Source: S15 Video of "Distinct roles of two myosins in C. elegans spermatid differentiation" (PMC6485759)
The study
The authors dissect spermatocytes from male worms, culture them on slides and film them live as they divide and differentiate into spermatids, which shed unwanted contents into a residual body. They test what two motor proteins, myosin II (NMY-2) and myosin VI (SPE-15), and actin do in this process.

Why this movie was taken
It is a detergent extraction test. Cells derived from two connected secondary spermatocytes of a him-5(e1490) male (the control strain) are held in Matrigel; 5% NP-40, a detergent used to permeabilise the cells, is added on top after the first time point, so the first frame is before detergent. Three panels, unlabelled: from the colours, left is GFP::SPE-15 (myosin VI, green), middle is SiR-actin (F-actin dye, red), right is the merge. Each frame is a 3D reconstruction of 13 spinning-disk confocal planes 0.5 µm apart, about every 30 s for about 30 min at 20°C; clock printed in each panel. The caption gives a 5 µm scale bar, but none is visible in the frames checked.

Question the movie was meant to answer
What happens to the myosin VI and F-actin signals, in amount and distribution, after detergent is added, and when?

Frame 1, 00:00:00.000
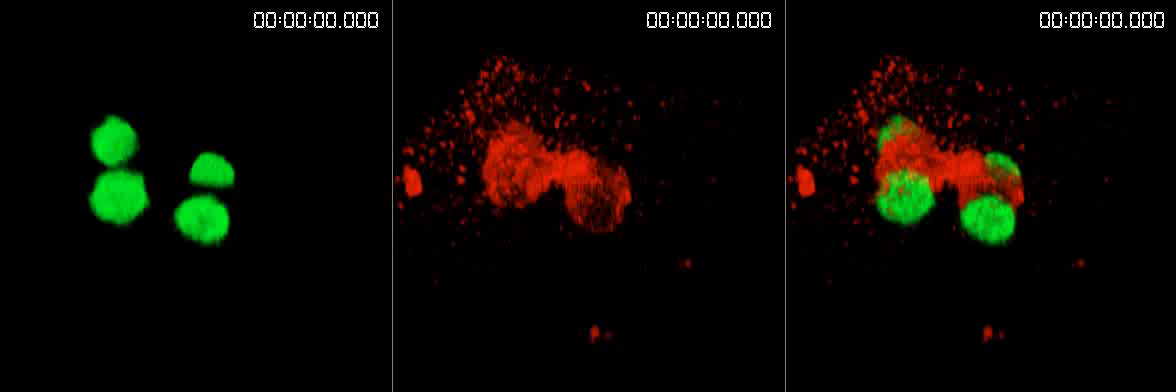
Two sister secondary spermatocytes, still joined, are partway through making four spermatids. In *C. elegans*, nuclei, mitochondria and fibrous body-membranous organelles go to the budding spermatids, while actin, ribosomes and other unwanted material stay behind in a residual body that is later shed. Myosin II is thought to help this residual body expand, and SPE-15 (myosin VI) forms a ring with actin at the boundary that lets each spermatid bud off [PMC8021524].

The state before detergent fits that sorting. F-actin marks one residual body per sister and a bridge joining them, while GFP::SPE-15 forms four solid bodies on opposite faces of the residual bodies. These bodies are narrower than the residual bodies, and in untreated cells SPE-15 gathers at the spermatid–residual body boundary and leaves the spermatids dim. They are therefore probably the four necks plus nearby SPE-15, with the spermatids themselves too dim to see. These bright, solid-looking reconstructions cannot show whether SPE-15 is a ring or fills the neck.

NP-40 should dissolve the membranes and let soluble proteins escape. Myosin VI that leaves quickly would probably be freely diffusing or held by membrane, whereas any that persists would be tethered to a detergent-resistant scaffold such as F-actin. F-actin should last longer, with two caveats: SiR-actin can itself stabilise filaments, and permeabilisation may let in more dye and brighten the signal without new polymerisation.

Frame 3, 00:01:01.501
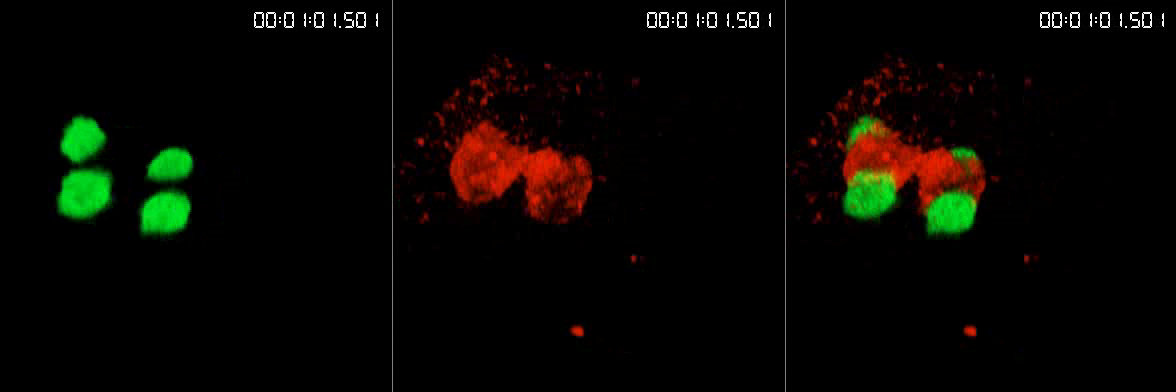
Myosin VI has not visibly been released in the first minute after detergent: GFP::SPE-15 still fills all four compact bodies at the probable necks at about its starting brightness, with no haze spreading around them. F-actin also persists in the residual bodies between them and across the bridge, so the two proteins remain largely segregated.

A soluble protein should escape a fully opened cell this small within seconds to minutes, so the simplest guess is that NP-40 is still diffusing through the Matrigel and has not yet breached the membranes. Retention of SPE-15 on a resistant scaffold in already permeable cells is possible too, and the bright, nearly saturated display could hide a modest loss.

The whole group shifts sideways between 20 s and 1 min, and the SPE-15 bodies look slanted and more angular while the actin bridge looks shorter. Movement during the z-stack, probably from fluid or gel flow, could skew them this way, so this is not good evidence of contraction or cell collapse.

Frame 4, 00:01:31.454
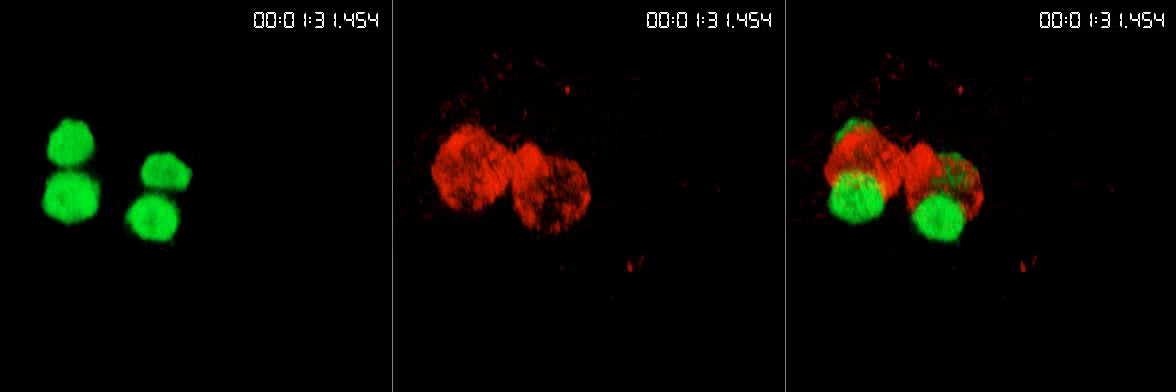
Myosin VI is still held at the probable necks a minute and a half after the first frame: GFP::SPE-15 fills all four bodies with as much total signal as at the start and no haze outside them. Either NP-40 has not yet opened the membranes, or SPE-15 is bound to something that resists it; the first remains the simpler guess.

Three of the SPE-15 bodies have rounded up again, and the F-actin bridge between the two sister cells is distinct once more. That quick recovery supports the earlier reading that their slanted, angular shapes came from movement during the z-stack rather than contraction or collapse.

F-actin remains in both residual bodies, but in the right-hand one it is patchier, with gaps through which SPE-15 of the upper neck shows. This could be early loosening of the actin network, but a change in orientation or in the reconstruction could do the same, so one frame cannot establish actin loss.

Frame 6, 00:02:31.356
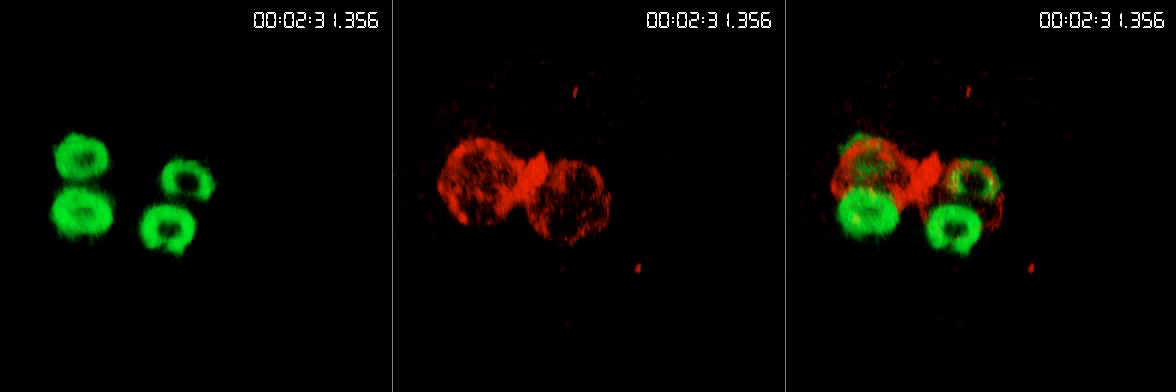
The necks are beginning to lose or rearrange myosin VI, probably because NP-40 has started to open the cells. GFP::SPE-15 fades from the middle of each body but stays bright in a thick rim. The right-hand pair hollows first, faintly by 2:00, and both have clear holes by 2:31, while the left-hand pair only dims in the middle. Total SPE-15 signal has fallen only slightly, so this is mainly a clearing of the centres. The centre is probably the opening of the neck, from which a loosely held pool escapes, leaving SPE-15 around the edge as a slower-leaving or tethered ring. That is the arrangement expected if SPE-15 lines an actin ring at the spermatid–residual body boundary.

F-actin signal falls by about a quarter between 1:31 and 2:31 and becomes a patchy shell over both residual bodies, exposing SPE-15 at the left-hand upper neck, while the bridge stays dense. Surface actin may be loosening first, with bridge filaments denser or more resistant.

Because both proteins thin together, axial drift clipping the tops of the cells could contribute. No released haze is visible, though a soluble protein would dilute quickly.

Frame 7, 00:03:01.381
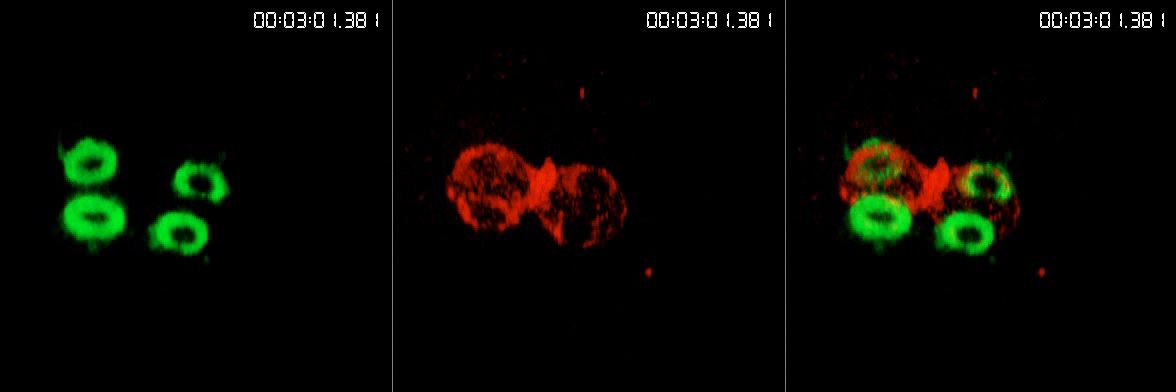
The necks keep most of their peripheral myosin VI while it continues to disappear from their centres. The left-hand pair, which lagged, now has clearly dark centres, yet the GFP::SPE-15 rims stay thick and bright. This fits a gradual opening by NP-40 that leaves a slower-leaving or tethered ring around the neck opening, although axial clipping could still exaggerate the hollows.

Faint SPE-15 fringes now appear on the outer, spermatid-facing edges of three rings, with dim specks beside the right-hand pair. Clipping would not readily create these. They lie where the spermatids should be, so they are probably SPE-15 spreading or remaining along the spermatid sides; small membrane blebs would look similar, and there is no membrane marker to decide. The amount outside the rings is small.

F-actin is being lost or rearranged unevenly: the right-hand residual body opens a larger gap in its lower middle, while the left-hand shell remains substantial. The bridge narrows but stays dense, so its filaments still look the more resistant.

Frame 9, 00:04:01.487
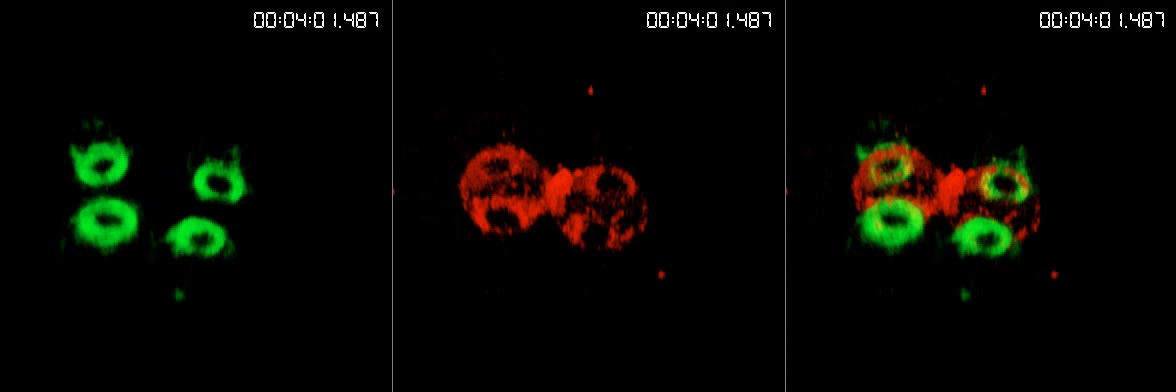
The necks still hold most of their myosin VI a minute later, though slightly more lies beyond the rings. All four are now distinct GFP::SPE-15 rings, thick and bright, with total signal essentially unchanged since 3:01. The fringes lengthen on both upper rings, toward the presumed spermatids, and a dim spot below the right-hand pair becomes distinct. These are probably weak SPE-15 along the spermatids, or blebs, and too little to drain the rings.

F-actin now has two clearer gaps in each residual body, lined up with the SPE-15-poor ring centres. A neck opening through the residual-body cortex would explain this match, although clipped tops could contribute. Around the upper necks, the remaining F-actin overlaps the SPE-15 rings more visibly. That makes tethering to filaments plausible, but overlap in a 3D projection does not show binding.

The earlier drop in F-actin signal has begun to reverse, with signal partly returning across the right-hand gap. Rearrangement, orientation or greater dye entry could explain this. The bridge remains dense.

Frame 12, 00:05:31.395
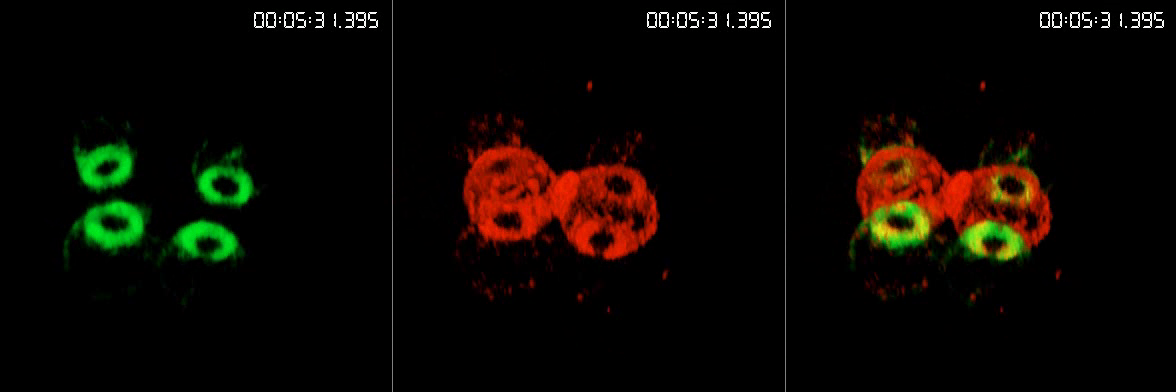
The permeabilised cells are gaining SiR-actin signal rather than losing F-actin, while the necks keep most of their myosin VI. SiR-actin signal nearly doubles between 4:01 and 5:31, filling in steadily over both residual bodies and reaching the lower necks, where it now overlaps the GFP::SPE-15 rings. The likeliest cause is more dye entering through opened membrane, or brightening in detergent, rather than new polymerisation. The dip between 1:31 and 3:31 was therefore not lasting net disassembly.

The ring centres stay poor in both proteins as the surrounding actin brightens, which favours real neck openings over clipped tops. The SPE-15 rings remain bright, so a resistant pool is more plausible; the overlap allows actin tethering without proving it.

Faint SPE-15 threads, including a curved one beside the lower left neck, now outline rounded spaces beyond the rings, and new SiR-actin specks lie beyond the upper and lower necks. They are probably the sparse cortex of the spermatids, which are otherwise dim in both channels, though ballooned membrane or loose debris could look alike.

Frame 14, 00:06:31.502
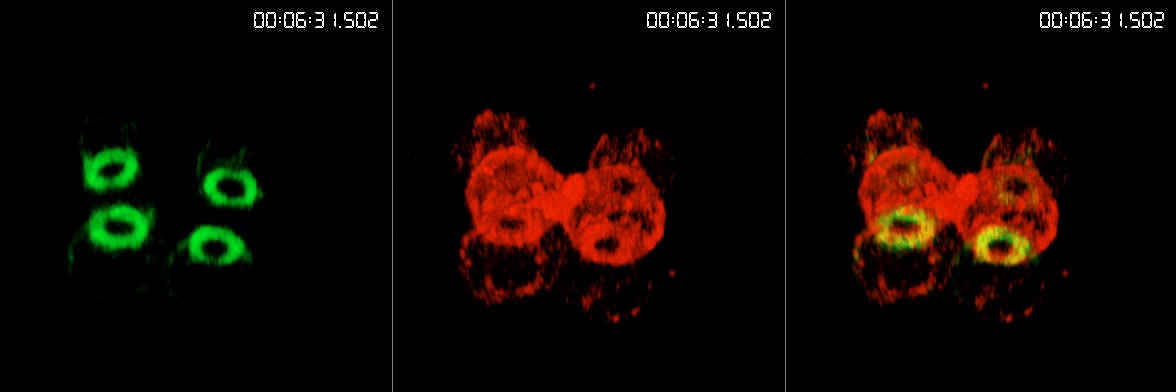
The detergent-treated cells now reveal four delicate SiR-actin shells, one outside each GFP::SPE-15 ring. Over the minute the shells change from scattered specks into caps on the upper side and a rounded outline below the left-hand cell; the lower right one remains fragmentary. Steady dye entry revealing sparse cortical actin is likelier than new polymerisation.

This layout matches untreated cells once residual bodies have formed: the outer shells are probably the spermatids, the lower left one about as wide as a residual body, and the myosin VI rings the necks joining spermatids to the actin-rich residual bodies. The faint SPE-15 threads follow the spermatid edges, so they are more likely cortical SPE-15 than ballooned membrane.

Myosin VI stays bright in the rings, now about a tenth weaker in total than at 5:31, while the outer threads fade. A detergent-resistant pool at the neck, perhaps anchored on actin, fits this better than wholesale release. SiR-actin overlaps the lower rings and continues filling gaps in the residual bodies.

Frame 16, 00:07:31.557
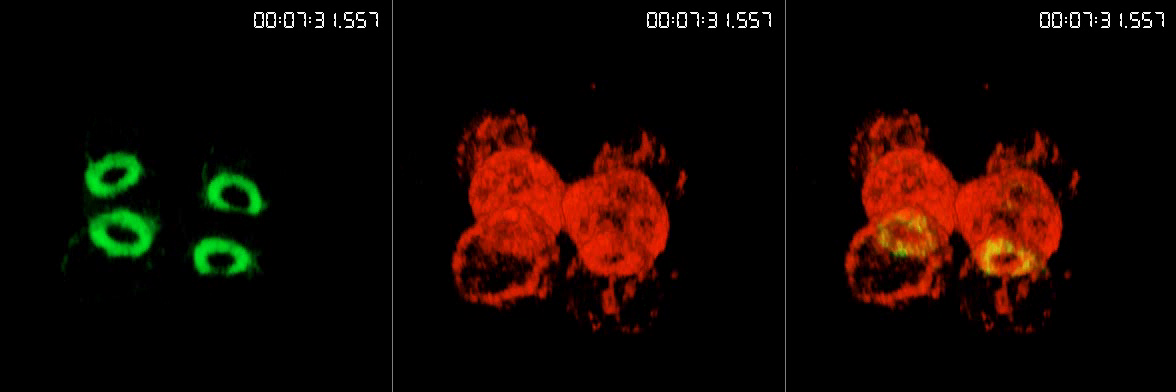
Myosin VI stays in its four rings while the actin-rich residual bodies beside them round up and appear to swell slightly. GFP::SPE-15 remains bright, but the rings look a little thinner, with wider openings, and most outer threads have almost gone. The lower left ring is fainter only in the merge, where SiR-actin now covers it, so this is not myosin VI loss. Persistence while weaker SPE-15 at the spermatid edges disappears supports a detergent-resistant pool at the presumed necks.

The dense bridge first broadens, then the two residual bodies meet along a thin dark seam. Detergent-weakened bodies probably expand and press together; the bridge may be absorbed or hidden, so severing is not established.

SiR-actin also fills much of the remaining gaps in the residual bodies and joins the lower left spermatid's specks into a nearly continuous shell, while a rod-like patch appears in the lower right spermatid. Greater dye access still seems likelier than polymerisation.

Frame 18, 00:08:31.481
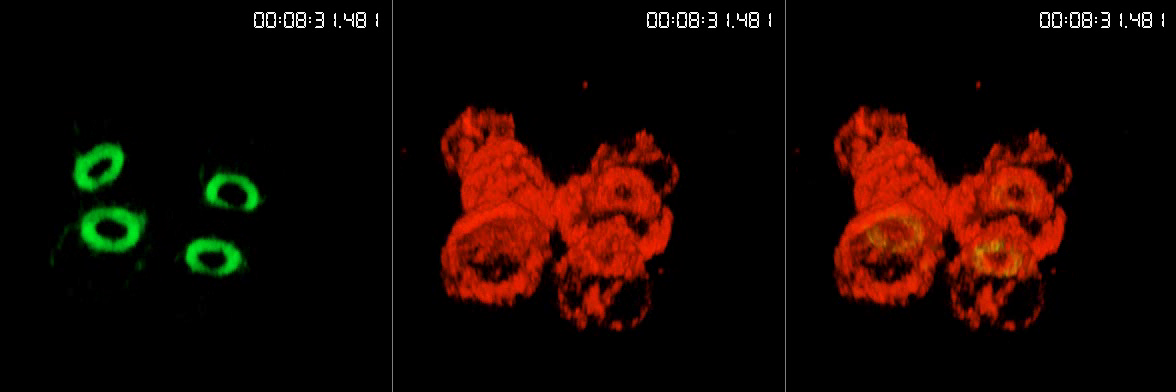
The residual bodies are now losing their smooth, rounded form, and the necks are starting to lose myosin VI. By 8:01 a transverse cleft opens in the right-hand residual body between its two GFP::SPE-15 rings, and it widens by 8:31. The left-hand body narrows and becomes ridged, and the two ring pairs move slightly apart. Detergent-weakened bodies probably rupture or deflate, though clipping of their upper surface could contribute to the cleft.

The cleft leaves a collar of F-actin with a dark centre around the upper right spermatid's neck, matching its SPE-15 ring. This strengthens the case for an actin–SPE-15 ring at the necks, without proving binding. SPE-15 signal falls by about a seventh over the minute, most at upper right, where the ring thins along its lower side. All four rings are still bright, and stronger overlying SiR-actin makes the merge exaggerate their fading.

SiR-actin keeps filling the spermatid shells, most clearly at lower left, as continued dye entry would predict. The swelling at 7:31 was brief, and the narrow actin connection between the sister cells is distinct again, so the bridge was not lost.

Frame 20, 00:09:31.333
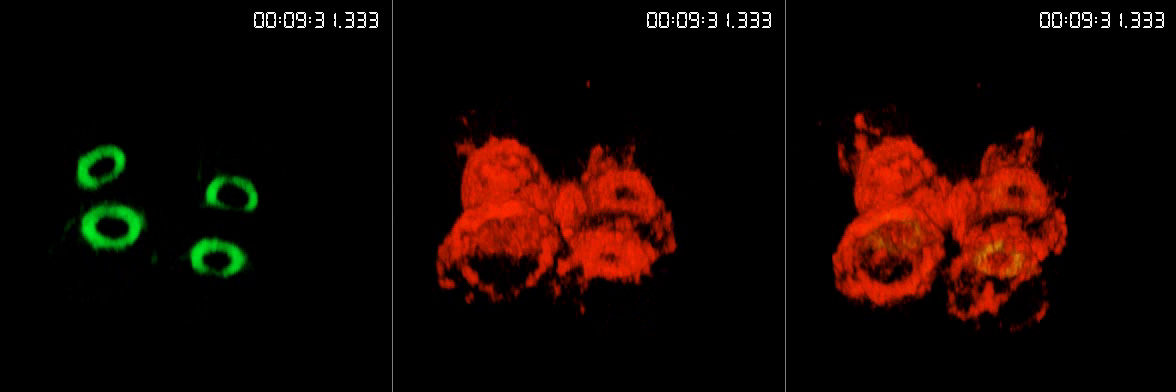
Two weakly held pools leave at once: the spermatids lose their thin actin shells, and the necks release myosin VI, while actin at the necks and in much of the residual bodies holds. By 9:01 both upper shells have shrunk to fragments. By 9:31 little remains of the lower right one and the lower left one has broken along its outer side, reversing the filling at 8:31. Sparse cortical filaments probably detach or disassemble once NP-40 removes their supporting membrane, though drift out of the imaged volume could contribute. The merge still shows the 9:01 actin pattern, so this timing rests on the separate SiR-actin signal.

GFP::SPE-15 falls by about a fifth at the necks in this minute. All four rings keep their diameter but thin, and the upper right one is very weak along its lower side, although F-actin still surrounds that neck. Loss of F-actin is therefore probably not what frees this SPE-15; a loosely bound fraction may be washing out.

A second F-actin collar with a dark centre emerges at the lower right neck, matching its SPE-15 ring. The cleft and the bridge persist.

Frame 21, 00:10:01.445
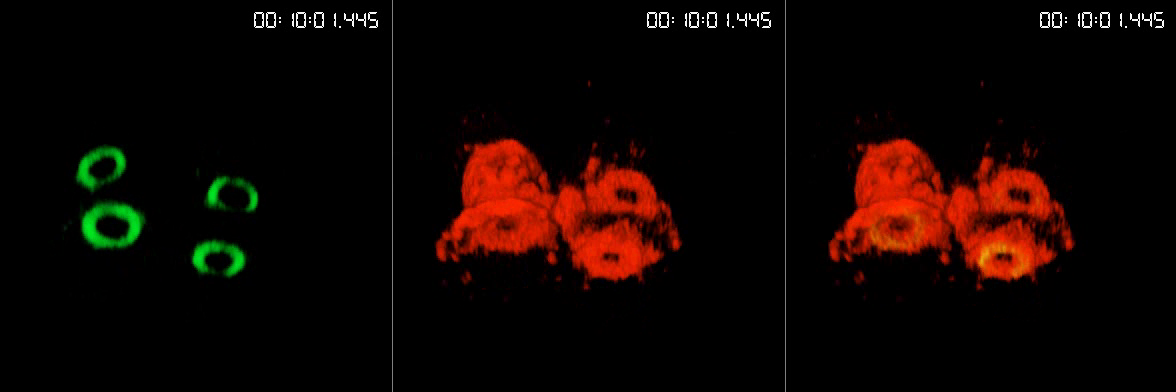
The spermatids have now lost nearly all their actin shells, and the actin that survives sits at the necks, in the residual bodies and in the bridge. The lower left spermatid, still half enclosed 30 s ago, keeps only side fragments and scattered specks. The merge now shows the same loss as the separate SiR-actin signal, so the stripping is real even though its exact timing remains uncertain. Losing a whole shell this quickly suggests that weakly anchored cortex detaches in pieces after its membrane dissolves, rather than filaments slowly depolymerising.

With that shell gone, a third F-actin collar is exposed at the lower left neck, matching its GFP::SPE-15 ring, and the openings of the two right-hand collars become clearer. At upper left, overlying actin still hides any collar.

Myosin VI is leaving these necks faster than actin. SPE-15 signal drops by about another seventh in 30 s, with the upper right ring nearly open along its lower side and the upper left and lower right rings thinning, while neck SiR-actin is essentially unchanged. Matching collars show that the two proteins share a site, but much of the SPE-15 there is probably not firmly held by actin.

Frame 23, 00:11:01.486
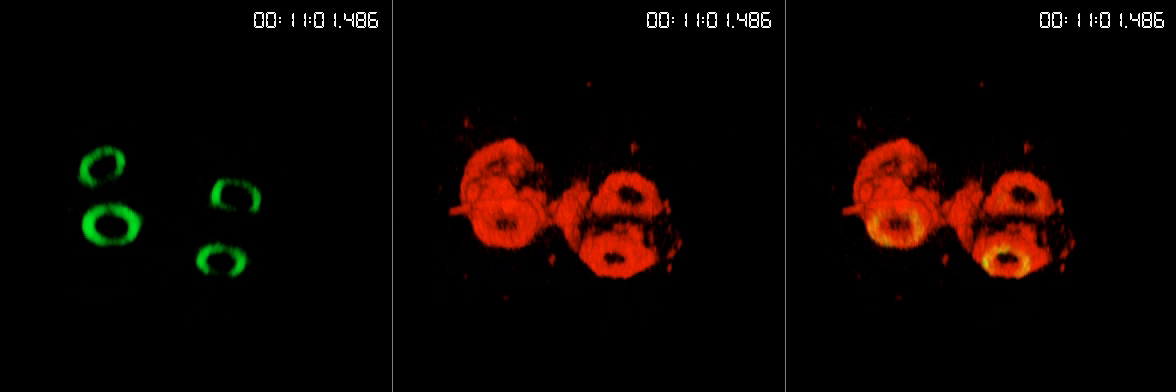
The necks are being stripped of myosin VI while actin that was not part of them also falls away, leaving cleaner F-actin collars. At the lower left neck, the flared actin skirt breaks up from the outside: by 10:31 its outer fringe has mostly gone, and by 11:01 only a compact collar and one short side spike remain. Some GFP::SPE-15 shows through better in the merge because the overlying actin has cleared; myosin VI itself has not increased.

The left residual body also erodes on the side facing its sister, and a shallow dark opening appears near the upper left SPE-15 ring. This may be the fourth collar emerging, though actin still partly covers it.

SPE-15 falls by about a quarter over the minute, to roughly half its 8:31 level, against about a seventh for neck SiR-actin. The upper right ring has a gap along its lower side, the upper left one gapes on its inner side and the lower right one thins on its outer side, while the lower left stays most complete. Such uneven loss, on collars that still have actin, points to release of a loosely bound SPE-15 fraction more than to bleaching. The bridge narrows but persists.

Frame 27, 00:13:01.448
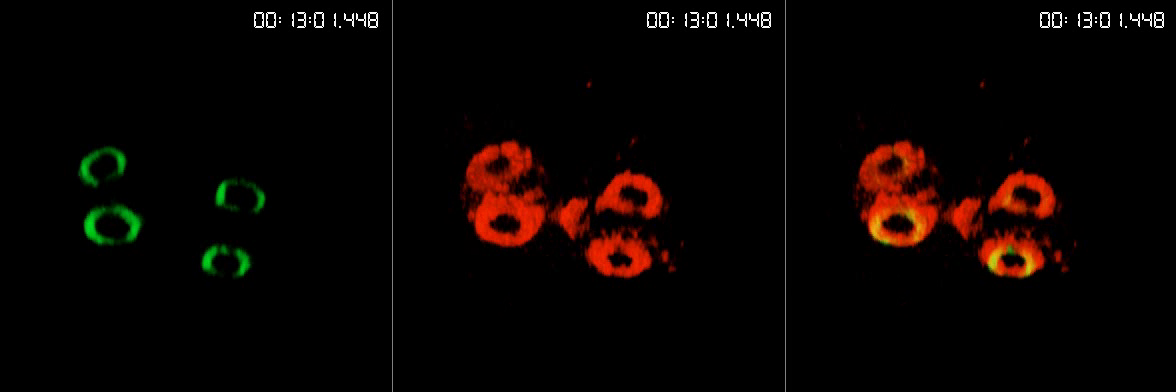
The detergent is now stripping actin from the residual bodies, leaving four separate neck collars that still carry some myosin VI. The left residual body thins steadily from about 11:30. This exposes the fourth F-actin collar, at the upper left neck, by 12:01, and its opening matches the GFP::SPE-15 ring there. By 13:01 only ragged strands join the two left collars, and the lower right collar has a frayed edge facing its former residual body. Probably the looser residual-body network breaks up while more densely packed or crosslinked neck filaments hold. The collars stay bright, so dye bleaching alone would not explain this selective loss.

The bridge, though dense earlier, does not resist like the necks: it shrinks to an isolated wedge, with only faint strands toward the left cell.

The fast loss of myosin VI is slowing. SPE-15 falls by another quarter over these two minutes, to a little over a third of its 8:31 level, but by 13:01 it loses only a few per cent per frame. The upper right ring remains broken and the lower right ring is weak along its outer side, while the lower left stays most complete. This slowing suggests that a loosely bound pool has mostly gone and a more tightly held remainder stays on the collars.

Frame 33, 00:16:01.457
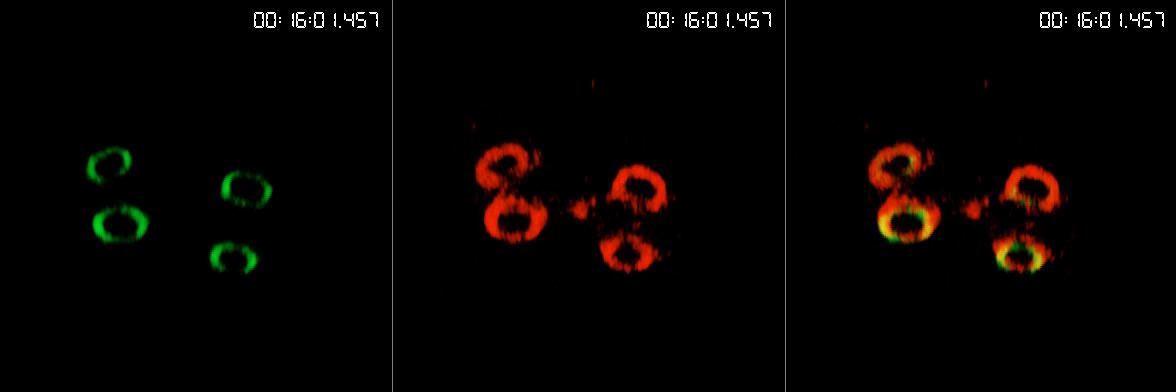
The detergent has now begun eroding the neck collars themselves. The upper left F-actin collar thins and, by about 15:30, becomes a C open on its inner side. The upper right collar frays along its lower side, facing its former residual body. The lower right collar frays along its upper side, but both lower collars also thin on their outer, spermatid-facing sides, most strongly at lower left, which still stays closed. The bridge wedge shrinks to a small ragged cluster. Filaments left beside the vanished residual-body network may detach easily, but thinning on the outer sides means that this is probably not the only cause. Slow depolymerisation or dye bleaching could add to it.

Myosin VI now declines gently, by about a sixth in three minutes while neck F-actin falls by about a third. All four GFP::SPE-15 rings persist, thin and patchy, with the lower left most complete. At upper left, SPE-15 is weakest on the side where actin is failing, as co-anchoring predicts. At upper right, however, SPE-15 had a gap by 11:01, before the actin frayed, so loss of actin alone does not explain it. In the merge, SPE-15 increasingly lines the inner edge of the lower collars as overlying actin clears.

